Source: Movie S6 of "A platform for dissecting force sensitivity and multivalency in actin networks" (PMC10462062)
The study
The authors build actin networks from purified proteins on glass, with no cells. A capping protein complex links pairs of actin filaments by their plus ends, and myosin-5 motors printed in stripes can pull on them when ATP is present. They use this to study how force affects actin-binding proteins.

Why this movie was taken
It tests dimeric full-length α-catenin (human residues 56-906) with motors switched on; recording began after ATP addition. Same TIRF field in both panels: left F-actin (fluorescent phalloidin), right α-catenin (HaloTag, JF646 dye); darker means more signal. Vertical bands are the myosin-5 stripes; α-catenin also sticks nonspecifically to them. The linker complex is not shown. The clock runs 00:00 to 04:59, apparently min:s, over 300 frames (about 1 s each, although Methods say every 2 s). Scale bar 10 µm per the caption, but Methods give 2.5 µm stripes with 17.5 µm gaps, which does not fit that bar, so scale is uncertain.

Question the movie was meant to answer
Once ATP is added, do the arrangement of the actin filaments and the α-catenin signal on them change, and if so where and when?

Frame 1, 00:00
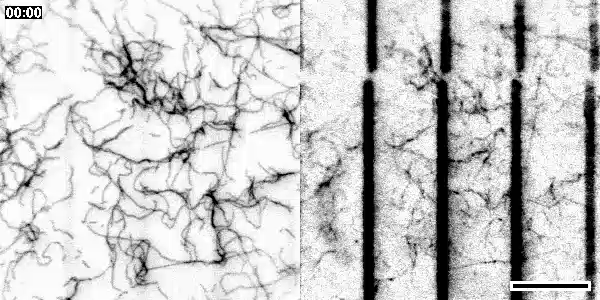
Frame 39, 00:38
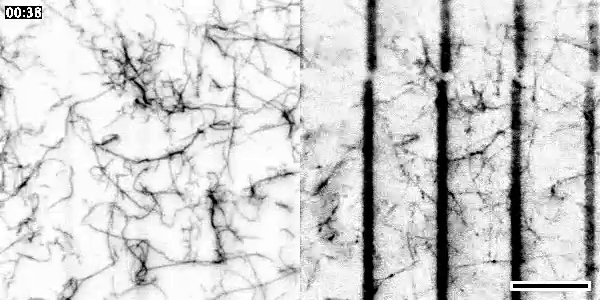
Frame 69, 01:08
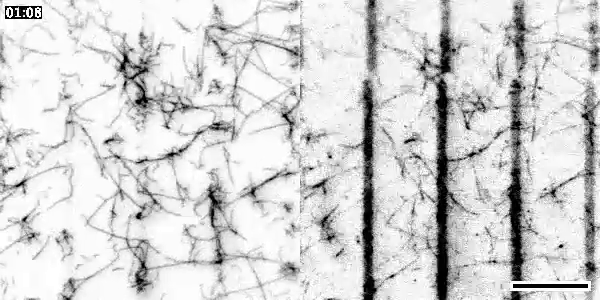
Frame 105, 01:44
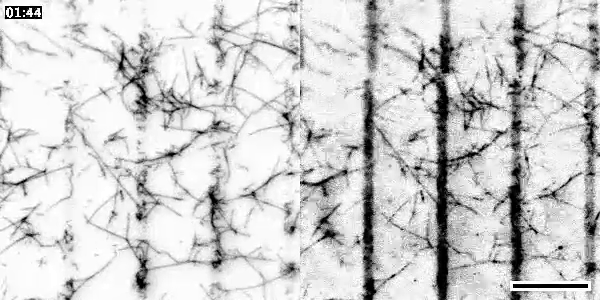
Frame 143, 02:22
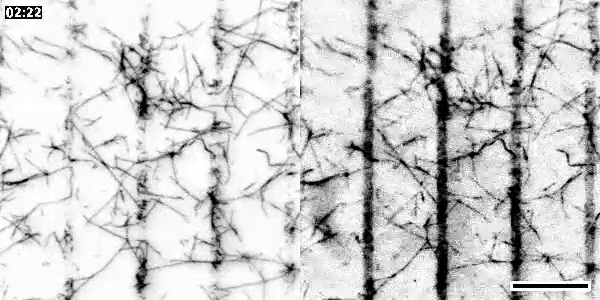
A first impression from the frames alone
Stripe loss of α-catenin and the later gain on gap actin look like a dip and recovery in available α-catenin. Seen (frames and earlier notes): the stripes lose α-catenin from about the time of the actin rupture (00:32-00:38) and level off near 01:30. Gap actin is flat until about 01:25, then rises steeply for about 20 s everywhere, including on isolated fragments. So the rise starts as stripe loss ends, nearly a minute after motion begins. Inference: adding ATP solution may have briefly diluted free α-catenin, letting adsorbed protein leave the stripes, and mixing then restored it. That would raise label everywhere without force. Alternatives: tension building late across the network, or cooperative binding with a lag. Flat gap label during the stripe loss counts somewhat against simple dilution.

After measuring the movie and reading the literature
Protein label on actin jumps late, field-wide
After ATP starts the motors, α-catenin leaves the motor stripes and mostly does not come back, and about a minute of movie clock later its signal on actin rises by roughly a third in all 16 areas measured; the cause of that late rise was not tested and may be partly a change in the solution rather than force.

What could not be tested comes first: no movie here shows the same exchange without force, without ATP or with the tail-deleted protein, and only compressed display intensities exist. Cause is therefore open, and everything below is one field.

Seen: when filaments begin to move near frame 30, the stripes begin to lose α-catenin. Loss decays over 16-30 frames and is nearly over by 85. On fixed low-actin pixels, none of the four stripes has refilled by frame 290; during the late rise six of eight segments fall slightly and one rises clearly. Where actin gathers, stripe signal does recover.

Seen: gap actin label slips about 6% in 12 of 16 tiles before motion, drifts up during stripe loss, then climbs about seven times faster from frame 88.8±0.5 for some 20 frames. All 16 tiles rise by 15-56%, but only in 7 is this their steepest rise. Gain is 32-33% in the three dimmer actin quartiles and 22% in the brightest. It bears no relation to local actin motion. It makes up about a third of the net gain.

Does this match a dip and recovery in available α-catenin? Partly. Bare glass falls during stripe loss and rises again with the actin label, and the rise persists far from actin, so halo alone is a poor account of it. That favours a field-wide change in solution. But gap label does not fall while the stripes empty, the stripes mostly do not refill, and Methods put α-catenin in the added buffer. I therefore treat stripe release as a separate process and prefer a one-way rise in free protein as buffer mixes (about 45%), with a lagging force response next (about 30%). A far-red gain change is unlikely because stripe pixels do not follow it.

The paper plots pre/post averages and later network states. Its ATP/apyrase test involves no mid-recording exchange, so force-activated binding stands; the timing in this movie should simply not be read as binding kinetics. Neither the source nor the passages opened in two related papers reports this time course. Movies 5 and 7 cannot test it. The useful next test is light-released ATP with a free-dye tracer, and the raw version of this recording.

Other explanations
(a) Full dilution dip and recovery, as proposed (about 15%). For: glass dips and returns; gap label falls about 6% in 12 of 16 tiles, though before motion; late rise is field-wide. Against: label drifts up, not down, during stripe loss; stripes mostly do not refill; matched α-catenin in Methods. My first check that stripe halo plus gap label reproduces the glass trace (R2 0.91) is not decisive: it uses the rise to fit the rise, and the distance test goes against halo from actin alone.

(b) Lagging or cooperative force response (about 30%). For: FL-specific gains in Fig. S7B and Fig. 4; straightness rises 0.43>0.487 before the kink; tile gains differ (15-56%) and tiles step at other times too. Against: no mechanical event with the step, no link to local motion, and glass rises too.

(c) Far-red laser or focus gain (about 10%). For: glass and actin rise by similar fractions. Against: a x1.33 gain is not seen in any of 8 fixed low-actin stripe segments (0.94-1.21). Actin-channel stability does not test the far-red laser.

(d) Stripe-released protein rebinding actin (about 5%). Against: rise begins as release ends; size not correlated with stripe distance (rho -0.17, p 0.33, n=35 components).

(e) Compression (under 5%): a keyframe falls at 87, but jumps at 9 keyframes are small or negative and the rise runs smoothly for 20 frames.

(f) Bleaching as the cause of stripe loss (about 5%): kink and plateau argue against it.

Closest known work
Nearest is PMC10462062 (source, opened): same experiment and net gain, as pre/post averages. Left as new: the early time course only, meaning delay, step and unreplaced stripe loss, in one field.

PMC7588232 (passages opened): α-catenin actin-binding domain gains on F-actin after ATP with two opposed motors, no significant change with either alone; before/after averages. Different construct and geometry; no late step in passages read.

PMC11343212 (passages opened): myosin-induced actin curvature bound by α-catenin, able to persist after breakage; structural, no such time course in passages read. PMC13233326: journal version, search opening only.

PMC8894357, PMC9402232 (search openings only): cooperative and catch-bond α-catenin; leads, not matches. PMC11118565 (search opening only): zyxin on tensed actin; different protein.

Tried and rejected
Halo as full explanation of glass: weakened by the distance test. "Gap label never dips" and "irreversible" stripe loss, from my first draft: narrowed, because 12 of 16 tiles fall slightly before motion and whole-segment signal recovers on some stripes where actin gathers. Strict synchrony: narrowed to 16 of 16 rising, 7 of 16 steepest then. Sweeping front: none resolved, but fitted tile midpoints spread 94-104 and 1 of 16 fits failed, so one is not excluded. Multiplicative regression (slope 0.84 plus 53 units): conflicts with proportional gain, but 7% of pixels were saturated and regression to the mean applies. Isolated fragments: too few (88 px). Drift and compression jumps: not found. ΔC paling: by eye only.

